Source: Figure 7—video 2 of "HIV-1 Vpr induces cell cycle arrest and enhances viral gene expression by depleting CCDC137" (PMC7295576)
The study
The authors look for host proteins targeted by Vpr, and use shRNA knockdown, reporter viruses and live imaging in human cells to test what these proteins do in the cell cycle and in HIV-1 gene expression.

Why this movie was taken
To examine CCDC137 knockdown without Vpr. Human U2OS cells expressing mClover-hGeminin(1–110 aa) were transduced with a lentiviral vector carrying no shRNA (upper row) or shRNA targeting CCDC137 (lower row). At 28 h after transduction, both were infected with V1/δ-Vpr/mCherry, a minimal HIV-1 lacking Vpr. Columns, left to right: transmitted light (phase contrast in the caption, DIC in the methods); mCherry (red), reporting viral gene expression; mClover-hGeminin (green), a cell-cycle reporter depleted in G1 and present in G2/M; overlay of all channels. Imaging began 12 h after infection, one image every 30 min for 60 h. No clock or scale bar is visible in the frames supplied.

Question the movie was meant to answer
Do viral reporter signal, cell-cycle reporter signal and cell behaviour over time differ between cells with and without the CCDC137 shRNA?

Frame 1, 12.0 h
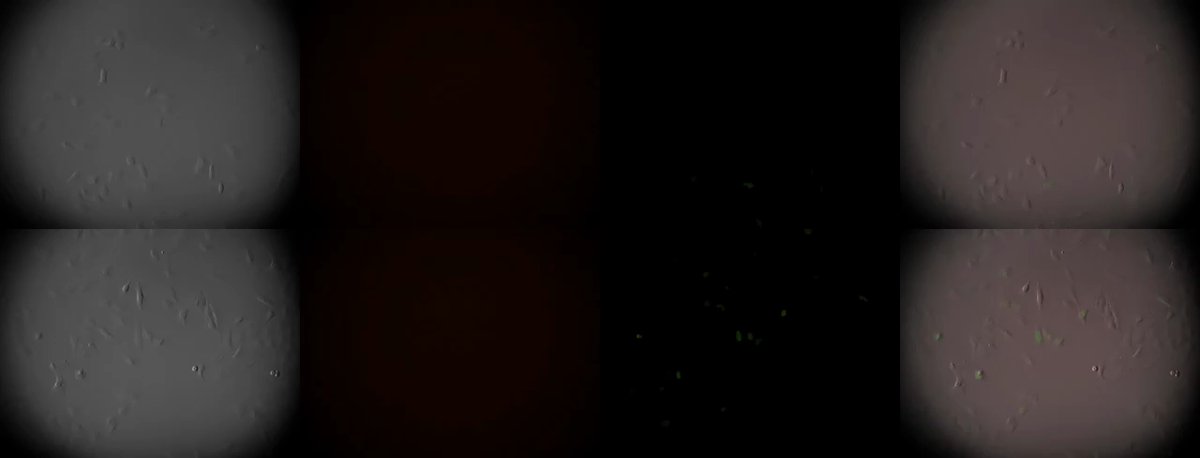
These U2OS cells carry two readouts. The mClover-hGeminin fragment follows the cell cycle: APC/C-Cdh1 has it degraded from late mitosis through G1, and it builds up again in nuclei through S, G2 and early mitosis. mCherry follows the virus, because it appears only after the HIV-1 genome has been reverse-transcribed, integrated and expressed. In other work, Vpr recruits the DCAF1-CRL4 ubiquitin ligase to destroy host proteins, and it arrests cells in G2/M. Here the virus lacks Vpr, so the shRNA tests whether losing CCDC137 alone changes cycling or viral expression.

At 12 h after infection, about 40 h after shRNA transduction, CCDC137 is probably already falling in the lower population, though nothing here measures it. Neither population shows mCherry above a diffuse background, which fits provirus that is still being established or is only starting expression. Scattered cells in both populations hold geminin while most are dark, as expected of unsynchronised cells with many in G1. Most cells are spread and attached; a few are rounded, which could mean mitosis, loose attachment or death. The knockdown field is more crowded and has somewhat more and brighter geminin-positive cells, so that difference is not yet evidence of arrest.

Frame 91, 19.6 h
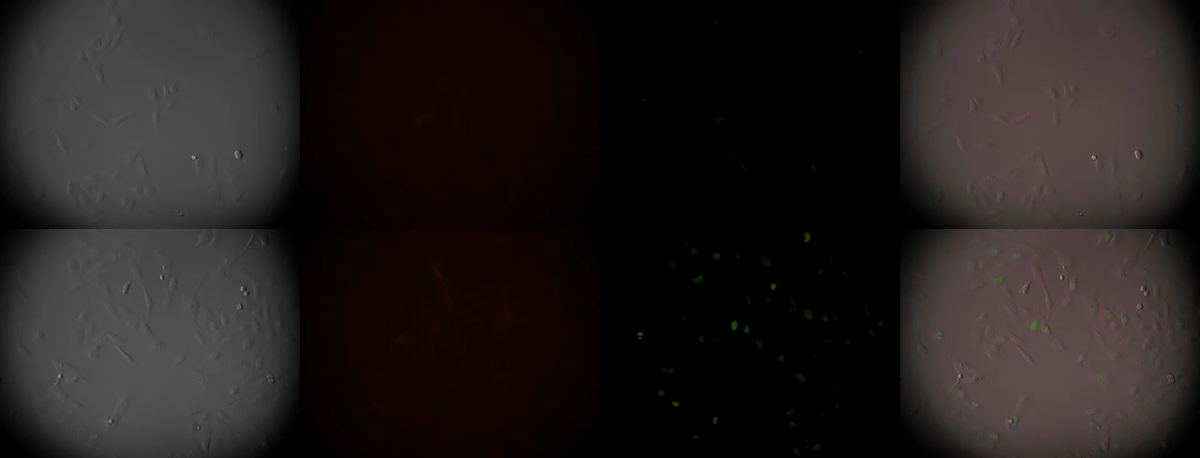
The two populations are starting to diverge in the cell cycle, although both still divide. In the control, geminin-positive cells round up, lose geminin within one half-hour step and split into two flattening daughters, at about 16.0-16.5 h, 16.5-17.0 h and 18.1-18.6 h, as expected when APC/C is activated at anaphase. Several knockdown cells do the same between 13.5 and 16.5 h, so mitosis is still open to them.

Even so, more and more knockdown nuclei accumulate geminin, from about a dozen faint ones to several dozen, many brighter. Cells are therefore entering S/G2 faster than they leave. Several nuclei, including the bright central one, stay positive throughout, but 7.6 h still fits within a normal S plus G2, so this could be an early G2/M delay or a partly synchronous wave of cycling.

Provirus is now being expressed. mCherry appears in one elongated knockdown cell by about 14.5 h and strengthens, with a few others following from 17 h; one control cell becomes faintly positive later. Loss of CCDC137 may favour viral expression, but the knockdown field holds more cells, so so few positives cannot settle it.

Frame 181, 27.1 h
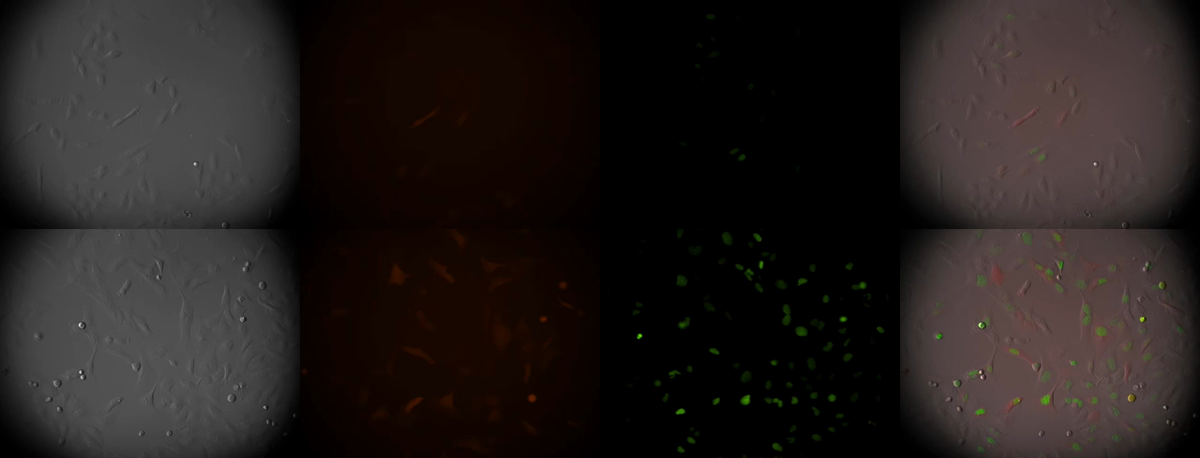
The knockdown population is piling up in S/G2/M, but as a delay and not yet a complete block. Geminin-positive nuclei keep gaining in number and brightness, with no collective loss of signal. The central cell, positive since 12 h, rounds with bright geminin at 25.6 h and by 26.1 h has divided: two bodies keep mCherry, lose geminin and flatten. Other knockdown cells round and divide at about 22.6-23.1 h and 25.1-25.6 h.

The control still cycles. One of its few mCherry-positive cells rounds at 25.1 h and is two daughters by 25.6 h, so expressing the Vpr-deficient provirus does not itself prevent mitosis. A larger geminin-positive control cell rounds at 24.6 h and separates into three bodies at 25.1 h, a multipolar division, so abnormal mitosis is not confined to the knockdown.

Viral expression spreads from a few knockdown cells to well over a dozen, while only about two control cells are clear. Both reporters brighten together in both populations between about 22 and 25 h, so part of the rise comes from the imaging, but knockdown cells keep turning positive after 25 h. Cell density alone probably cannot explain the gap; CCDC137 loss therefore probably raises proviral expression, directly or through the G2/M delay.

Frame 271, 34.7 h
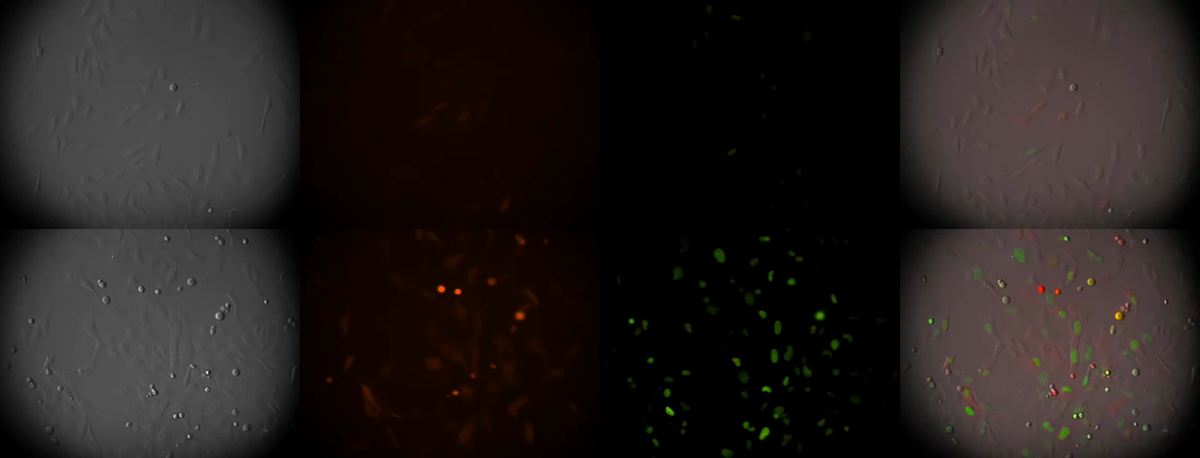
The knockdown population holds its S/G2/M pile-up because some cells still leave it as others enter. One cell carrying both reporters rounds at 27.1 h, is two bodies with less geminin at 27.6 h and has spread by 28.1 h; two more mCherry-positive cells divide at 29.6-30.2 h, and two without clear mCherry at about 29.1-29.6 and 31.2-31.7 h. Viral expression is therefore compatible with mitosis here too.

Other attempts look abnormal. One cell rounds with geminin at 33.2 h and by 33.7 h has broken into about four small bodies that do not spread, through multipolar division or death. A large cell carrying both reporters rounds by 32.2 h and is probably the same sphere still present at 34.7 h, longer than most control mitoses. Two neighbouring, spread mCherry-positive cells round after 33.4 h without clear geminin, which favours detachment or death. Small refractile cells become more common, which points to cell loss.

Proviral expression also broadens among spread knockdown cells, which rounding cannot explain. The control keeps a few weak mCherry cells and few geminin nuclei; cells that round with geminin at 29.6 and 31.7 h have lost it and re-spread within an hour, as in normal mitosis.

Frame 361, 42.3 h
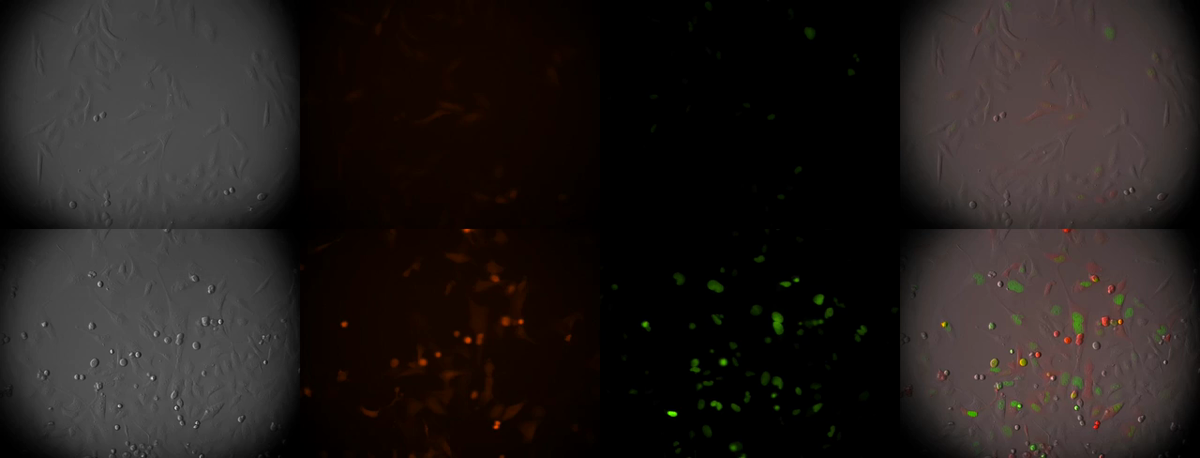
The knockdown's S/G2/M pool swells until about 37 h and then shrinks, from roughly 65 clearly geminin-positive nuclei to about 45 by 40 h, where it stays. Some cells leave by dividing: geminin-positive cells round and split at about 35.7-36.2, 38.2-38.7 and 40.2-41.2 h. Others fail. The large round cell that carried both reporters loses geminin by 36.2 h, keeps mCherry and remains one sphere to at least 38 h. Loss of geminin alone argues against leakage and fits late APC/C activation without cytokinesis. Another cell rounds with both reporters at 37.7 h and fragments by 40.2 h. The two mCherry-positive neighbours stay round and start to drift by 38 h without dividing, so detachment or death also drains the pool.

Two large geminin-positive nuclei lying along one elongated knockdown cell move together and abut by about 41 h, so that cell is probably binucleate.

Control cells still cycle: one rounds with geminin at 35.7 h and is two bodies by 36.2 h, and mCherry-positive control cells divide at about 39.2 and 40.7 h. Control mCherry remains sparse and weak, whereas spread knockdown cells still express it, so the difference persists despite the cell loss.

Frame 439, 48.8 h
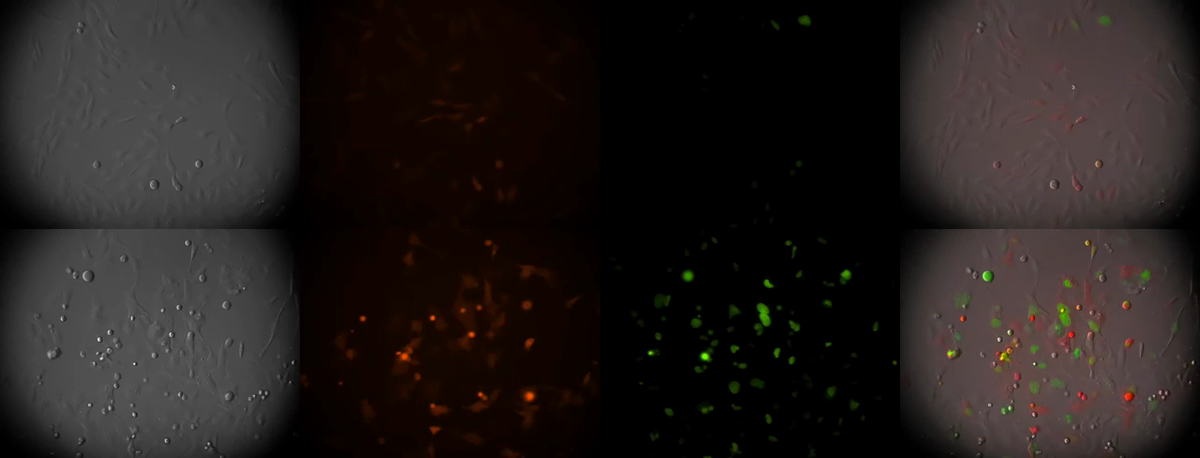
The knockdown population stays in its S/G2/M pile-up, with dozens of geminin-positive nuclei and the large central pair positive throughout. The decline seen by 42.3 h has not continued, so exit or death is probably again roughly matched by entry.

Some held cells try to leave. One very bright geminin cell, elongated at 42.3 h, migrates, rounds up by about 46.6 h and keeps its geminin to 48.8 h, as in stalled mitosis, though a dying cell could look the same. Another cell, bright for mCherry, is round with geminin at 47.3-47.8 h and has lost most of it by 48.3 h while staying a single sphere with full mCherry, which fits APC/C activation without division. A large round geminin-bright cell has been round from 47.8 h and is a good candidate for mitosis.

Spread mCherry-positive cells also contract into bright round clusters, while others still express provirus. Control cells keep dividing, several carrying mCherry: geminin-positive cells round and lose the signal within half an hour at about 43.3, 44.8 and 45.3 h. One control cell differs. It rounds at 44.3 h and is still round, with faint signal for both reporters, at 48.8 h, so prolonged rounding can occur without the shRNA.

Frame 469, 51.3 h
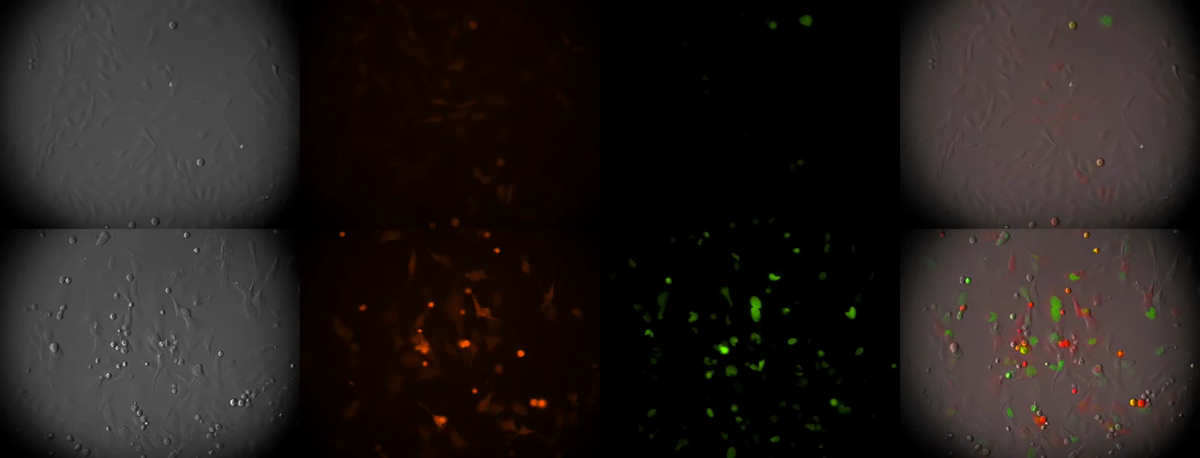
Both populations complete mitoses in this interval. A rounded control cell without clear geminin elongates into a probable dividing group at 49.3 h and has flattened by 49.8 h, as expected once APC/C is active. Another control cell, already geminin-positive while spread at 48.8 h, rounds by 50.8 h with geminin and is still round at 51.3 h. The control cell that rounded at 44.3 h has now stayed round for seven hours, so not all control rounding is brisk division.

The knockdown remains in its S/G2/M pile-up, with the large central nuclei still positive, but its block is leaky. The large cell that was round with geminin at 48.8 h is replaced by 49.3 h by two flattening bodies with only traces of geminin, as in division after about 1.5 h of rounding. By contrast, the very bright geminin cell stays bright without dividing, nearly five hours after rounding, which favours stalled mitosis or death. Beside the round mCherry cell that has lost geminin, a spread neighbour carrying both reporters contracts into a second sphere by 50.3 h, so this doublet is two cells and not daughters.

Spread, elongated knockdown cells still express provirus strongly while control mCherry stays weak, so rounding alone does not create the difference.

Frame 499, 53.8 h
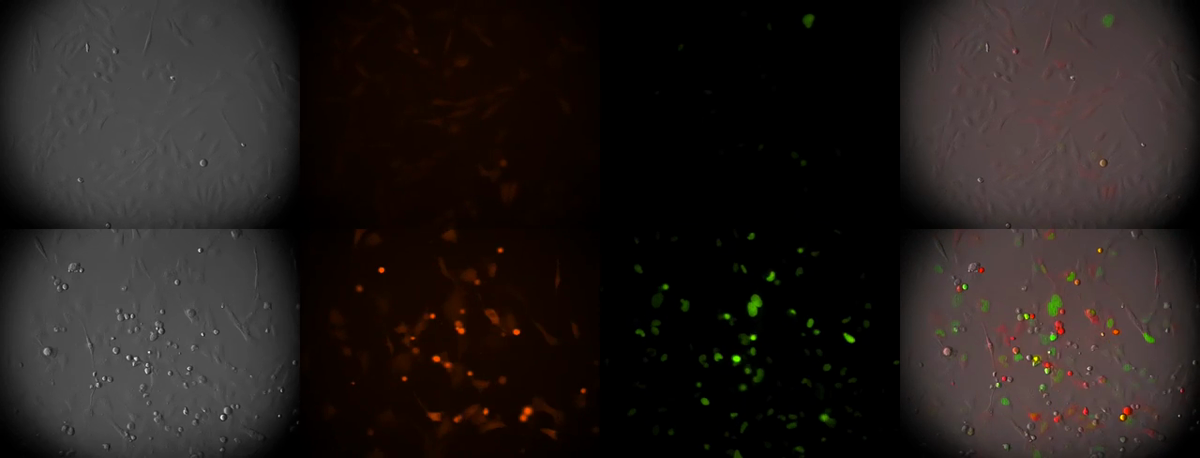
The knockdown population stays in its S/G2/M pile-up: dozens of nuclei, including the large central pair, keep geminin, with no collective loss that would mean release into G1. The very bright geminin cell also persists without a clear division.

A control cell offers the contrast. It is round with geminin until 51.8 h, becomes two geminin-negative daughters at 52.3 h, and these have flattened by 52.8 h. Both daughters carry mCherry, so a cell expressing the Vpr-deficient provirus divides normally after about an hour and a half of rounding. Another control cell stays round throughout, now for more than nine hours.

The knockdown's mCherry doublet keeps both bodies round and shifts orientation without spreading; only one body still holds geminin, as expected of two cells that rounded separately. Elsewhere a spread mCherry-positive cell without geminin contracts into a bright sphere by 52.8 h, so the sudden brightness there is concentration of existing mCherry and not new viral expression. An mCherry-positive cluster stretches at about 52 h, then resolves into compact bodies by 53.4 h, probably detaching or dying. A spread neighbour keeps changing shape and expressing, so infected survivors remain active, while control mCherry stays weak.

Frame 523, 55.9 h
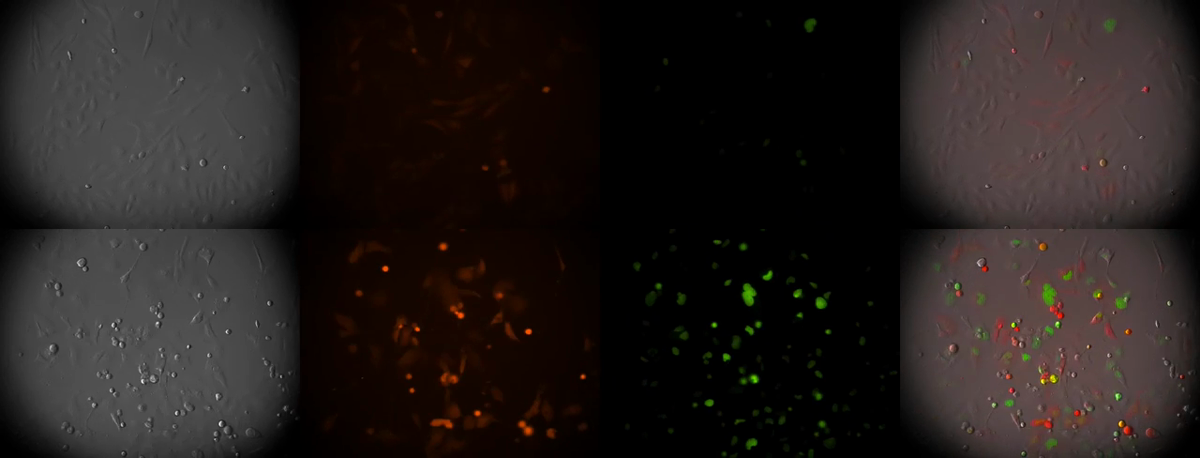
The knockdown population still sits in S/G2/M, and individual cells show two outcomes. One strongly geminin-positive cell stays alive and motile: its nucleus narrows to a rod at 54.5 h, then fills out again by 55.9 h without losing geminin, which fits squeezing during migration in G2 rather than division. The largest central geminin body persists as two abutting lobes, which fits the two nuclei that came together earlier better than a single misshapen nucleus.

The very bright round cell, probably the one I have followed, stays bright to 55.2 h and is gone from its place by 55.5 h, with no daughters evident, so detachment or death after a stall is likelier than APC/C-driven exit. A second, equally bright sphere carrying both reporters has drifted next to it and remains, so their identities are not fully certain.

Spread knockdown cells still express provirus strongly. In the control, a compact mCherry-positive, geminin-negative round cell appears at 55.5 h, by rounding or drifting in; the long-rounded cell persists, and the rest stay weak, with few geminin-positive nuclei and one unusually large one that has kept its signal.

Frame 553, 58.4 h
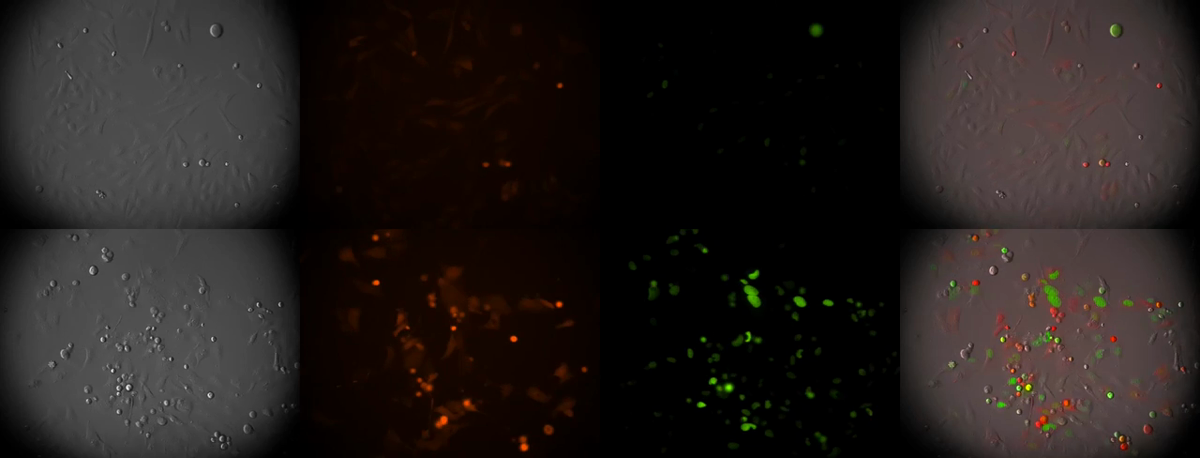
Control cells are dividing at the end of the interval. One mCherry-positive cell rounds with weak geminin at 57.9 h and is two geminin-negative bodies by 58.4 h. Another, whose unusually large nucleus has held geminin for about a day, stays spread until 58.0 h and then rounds into a big, still geminin-positive sphere by 58.4 h, as expected before APC/C activation. A long S/G2 and a large, possibly polyploid nucleus therefore occur without the shRNA too. Two compact mCherry-positive bodies flank the long-rounded control cell and are probably loose or dying.

Knockdown cells also attempt mitosis, with mixed results. One rounds with bright geminin at 56.4-56.9 h, dims and shows a smaller body beside it at 57.4 h, and by 57.9 h is a round cell without geminin that has not re-spread, so APC/C activation without normal re-spreading, or death, fits. A sphere carrying both reporters resolves by 58.4 h into two or three bodies with less geminin, as in division. Another round double-positive cell persists, compatible with mitotic stall or death. Large central nuclei keep geminin and look like adjacent ovals, favouring a binucleate cell or overlapping cells. Spread neighbours still express provirus, while control mCherry stays weak.

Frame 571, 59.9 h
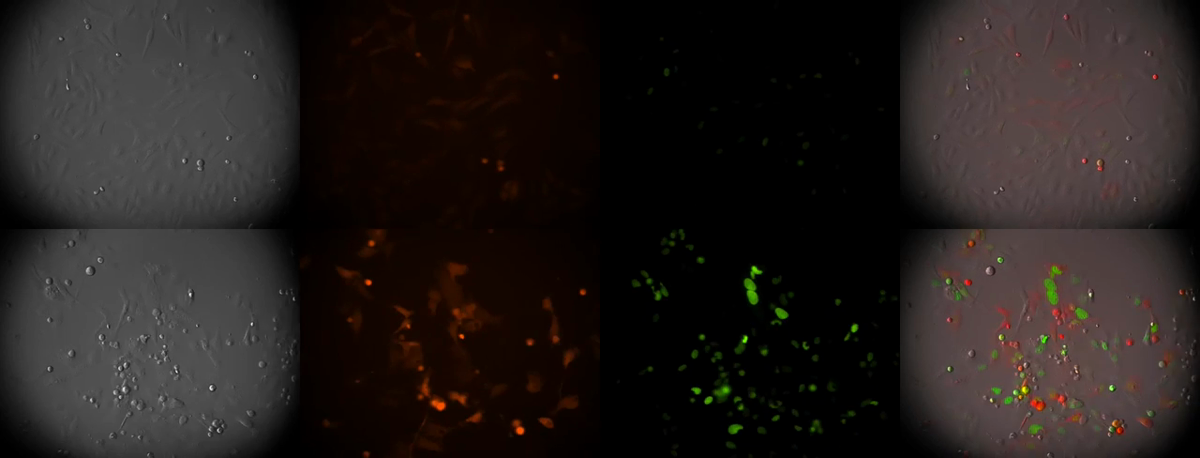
The control's very large round cell leaves mitosis quickly. It is still a sphere with geminin at 59.1 h; by 59.4 h the geminin is gone, and an elongated body with a flattening neighbour lies in its place, both spread by 59.9 h. About an hour of rounding followed by re-spreading on the spot fits normal mitosis with APC/C clearing geminin, and the two shapes are probably daughters, so even this long-delayed, oversized control cell gets through. The mCherry-positive bodies beside the other, long-rounded control cell shift relative to it without spreading, which favours loose cells over daughters.

The knockdown population remains in its S/G2/M pile-up, though it too leaks: where a sphere carrying both reporters broke into smaller bodies at 58.4 h, spread mCherry-positive, geminin-negative cells now lie, as expected of re-spread daughters. The paired central nuclei hold geminin throughout, while a neighbouring positive nucleus moves toward them, so these held cells are still alive and motile. The round cell carrying both reporters keeps its shape as its geminin becomes dimmer and more diffuse, through slow degradation, death or lost focus. Spread mCherry-positive cells elongate and reshape while still expressing provirus strongly. Control mCherry stays weak.

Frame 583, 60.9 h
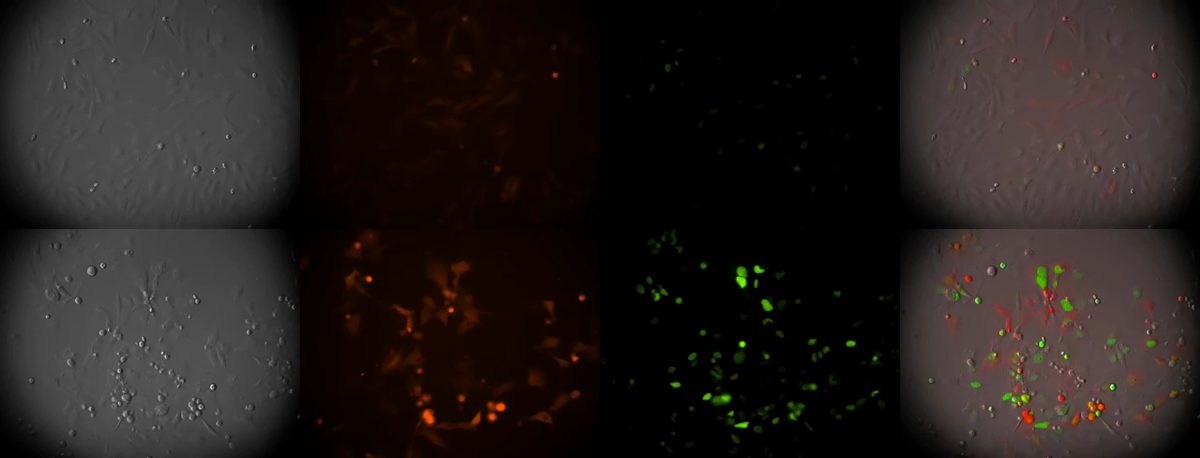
Loose rounding and continued proviral expression still mark the knockdown population, and its S/G2/M pile-up holds. The two large central nuclei stay geminin-positive and become more compact, but they keep touching and shift together by 60.9 h, as expected if they share one cell. A nearby irregular, geminin-bright body becomes compact and round by 60.4 h and stays bright, consistent with mitotic entry before APC/C activation or with a dying cell contracting. A cluster of round mCherry-positive cells shifts together without re-spreading, as weakly attached cells would. One spread mCherry-positive cell appears to be replaced by a compact round body by 60.4 h, through contraction or drift. Other spread cells reshape while still expressing provirus.

In the control, the mCherry-positive bodies beside the long-rounded cell fade and break up, as dying cells would, while that cell stays round after more than 16 h. Another control cell, spread with nuclear geminin at 59.9 h, turns irregular and refractile at 60.4 h and is a small, geminin-bright ball by 60.9 h. It is much smaller than the mitotic control cells, so a dying, contracted cell is likelier than early mitosis. Control mCherry remains weak.

